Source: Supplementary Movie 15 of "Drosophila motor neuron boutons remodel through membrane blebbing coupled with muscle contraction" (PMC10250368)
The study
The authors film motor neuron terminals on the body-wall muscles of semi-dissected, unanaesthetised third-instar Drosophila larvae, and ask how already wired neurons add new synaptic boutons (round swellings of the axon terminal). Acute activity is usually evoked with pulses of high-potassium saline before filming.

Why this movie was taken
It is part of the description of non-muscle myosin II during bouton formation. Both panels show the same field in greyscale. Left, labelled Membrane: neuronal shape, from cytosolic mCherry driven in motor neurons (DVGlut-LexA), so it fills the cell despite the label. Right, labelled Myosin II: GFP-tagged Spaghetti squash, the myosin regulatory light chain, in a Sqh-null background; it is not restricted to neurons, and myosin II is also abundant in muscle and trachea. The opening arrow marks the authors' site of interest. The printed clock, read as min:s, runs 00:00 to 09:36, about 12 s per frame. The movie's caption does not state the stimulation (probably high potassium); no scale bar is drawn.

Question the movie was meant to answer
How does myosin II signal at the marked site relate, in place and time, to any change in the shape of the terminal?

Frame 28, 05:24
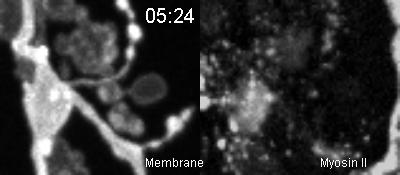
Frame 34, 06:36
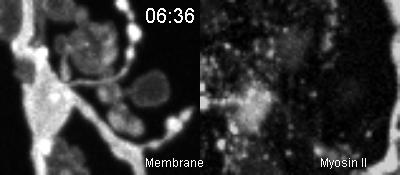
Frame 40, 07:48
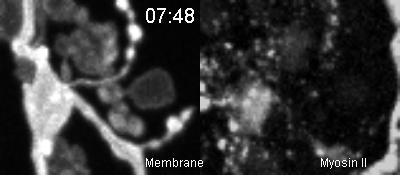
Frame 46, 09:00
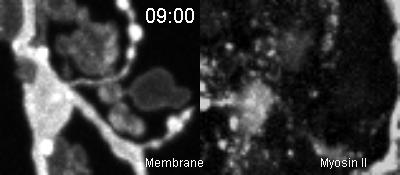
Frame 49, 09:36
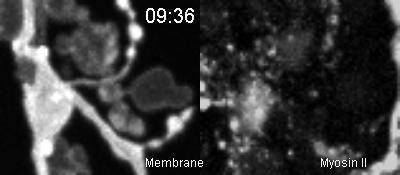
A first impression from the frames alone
The new bud buds again while its main sphere nearly stops widening, and total growth speeds up. Seen: from 08:12 a blunt lobe breaks out of the bud's far side and lengthens to about 09:00, then slows. The main sphere nearly stops widening but does not shrink, and the whole outline gains area faster than just before. Inference: one patch of cortex or surrounding matrix yields and lowers the resistance to inflow, so axonal cytoplasm goes there. This resembles a bleb on a bleb, and would let one budding event make a multi-lobed swelling. No Sqh focus appears at the lobe or its waist, so any local myosin trigger is unseen. Local actin-driven protrusion is an alternative.

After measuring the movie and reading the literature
A new nerve bud sprouts a second bud
In one filmed event, a freshly formed swelling on a fly motor nerve ending pushes out a second, smaller swelling from its far side while the first widens about half as fast; the authors already outline and arrow this second bud in their own figure, and whether total filling changed cannot be told from a flat view.

What cannot be tested comes first: this movie has no depth, no actin or membrane marker and no perturbation, so neither total volume nor the cause of the lobe can be settled. Everything measured concerns one event.

In that event a new bouton buds again. From about 07:48 a corner sharpens on its lower far side. By 08:12 a rounded lobe with a waist stands out, and it lengthens until about 09:00 before slowing. Drift is under a pixel, no frames repeat, and the one focus step is far earlier.

Two parts of the description need correcting. The main body does not nearly stop; its fitted radius grows at about half its former rate, 0.18 against 0.34-0.40 px per frame. And faster total growth is shown for outline area only: +31% at frame 41, against 8-10% at placebo break points. A thin lobe adds much outline and little volume. With round cross-sections, volume growth over the lobe period changes by 1 +/- 4%, while the body's own falls up to about 40%. Against a simple constant, the first four frames are 12-16% faster in volume too, and a lobe deeper than round would mean faster filling, a flatter one slower. So neither acceleration nor constancy is established.

No Sqh focus appears at lobe or waist, where the same measure finds the neck punctum easily. A dim or brief signal could be missed.

The best reading is a sequential, non-retracting bleb. A bud on an existing bud was seen by eye in 2 of 5 other movies, Movie 7 and Movie 17, where the authors arrow it, and not in Movies 6, 8 or 16. The parent in Movie 17 is not visibly enlarging, so it does not test the slowing. What yields, cortex or matrix, is not seen. The neurite and bright Sqh edge beyond the tip may steer or stop the lobe.

The source paper already shows the event. Fig. 4d outlines the second bud and marks a second site; the kymographs of Fig. 4f and Supplementary Fig. 16a carry two arrows and two rises. The text describes sequential blebs, and the supplement plots single versus thread events. Consecutive blebs fed by redistributed cytoplasm are known in zebrafish germ cells and reviewed in a check. What is left is a rough account of growth sharing in one event, so interest is low. Z-stack volumes across several events would settle it.

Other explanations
1) Lobe already present above or below the plane, coming into view. Against: continuous edge advance, precursor corner, stable drift, rising outline. About 10%.
2) Local actin-driven protrusion. Against: blunt rounded shape, and low actin at forming edges elsewhere in the paper (Fig. 2). No actin channel here, so untested. About 8%.
3) Moulding by obstacles: neighbouring neurite tip and bright Sqh edge about 5 px beyond the lobe tip. For: growth slows near them. About 5% as sole cause, 20% as contributor.
4) Lower tip resistance raising total inflow (first reader). This is compatible with bleb formation and concerns flow, not lobe identity. For: area +31%, brief 12-16% volume burst. Against: no net volume change over frames 41-49 if round. About 30%.
5) Myosin pinching at the waist. Against: no focus while the neck punctum is obvious; dim or brief signal not excluded. About 2%.

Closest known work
PMC10250368 (opened, source; nearest): same event outlined and arrowed, sequential non-retracting blebbing stated. Left as new: only the rough account of how growth is shared between body and lobe, in 1 event.
PMC6391022 (opened, passages): zebrafish germ cells, two consecutive blebs, inflation by redistributed cytoplasm at constant cell volume. Differs: migrating cell whose body contracts, not a bud on a bud.
PMC9337749 (opened, passages; review): cortex re-forms and may drive retraction or a consecutive bleb; individual blebs smaller when several form. Differs: not neurons.
PMC6709223 (opened, passages): rapid activity-driven bouton budding versus filopodial growth; no re-budding of a growing bud in passages read.
PMC3989058 (opened, search terms gave no match). PMC5709380 (abstract only).

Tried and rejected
Integrated mCherry as a volume proxy: not used, since core brightness stays about 42-45 while the body enlarges, so it restates area. Early masks merged with arrows or the neurite, and threshold 40 leaked; those results were dropped. The radial tip measure jumped onto the neurite after frame 45, so the axial trace was used. The fixed cut between body and lobe credits body growth beyond it to the lobe, so the 37-56% body slowdown is an upper estimate. A Sqh cluster below the lobe (x163-186, y118-132) rises slightly (16-24 to 23-28) but was there before and sits by the neighbouring neurite. Neither 'total growth speeds up' nor 'total growth is constant' is treated as shown. My earlier statement that the Movie 17 lobe is reabsorbed was not measured and is withdrawn.

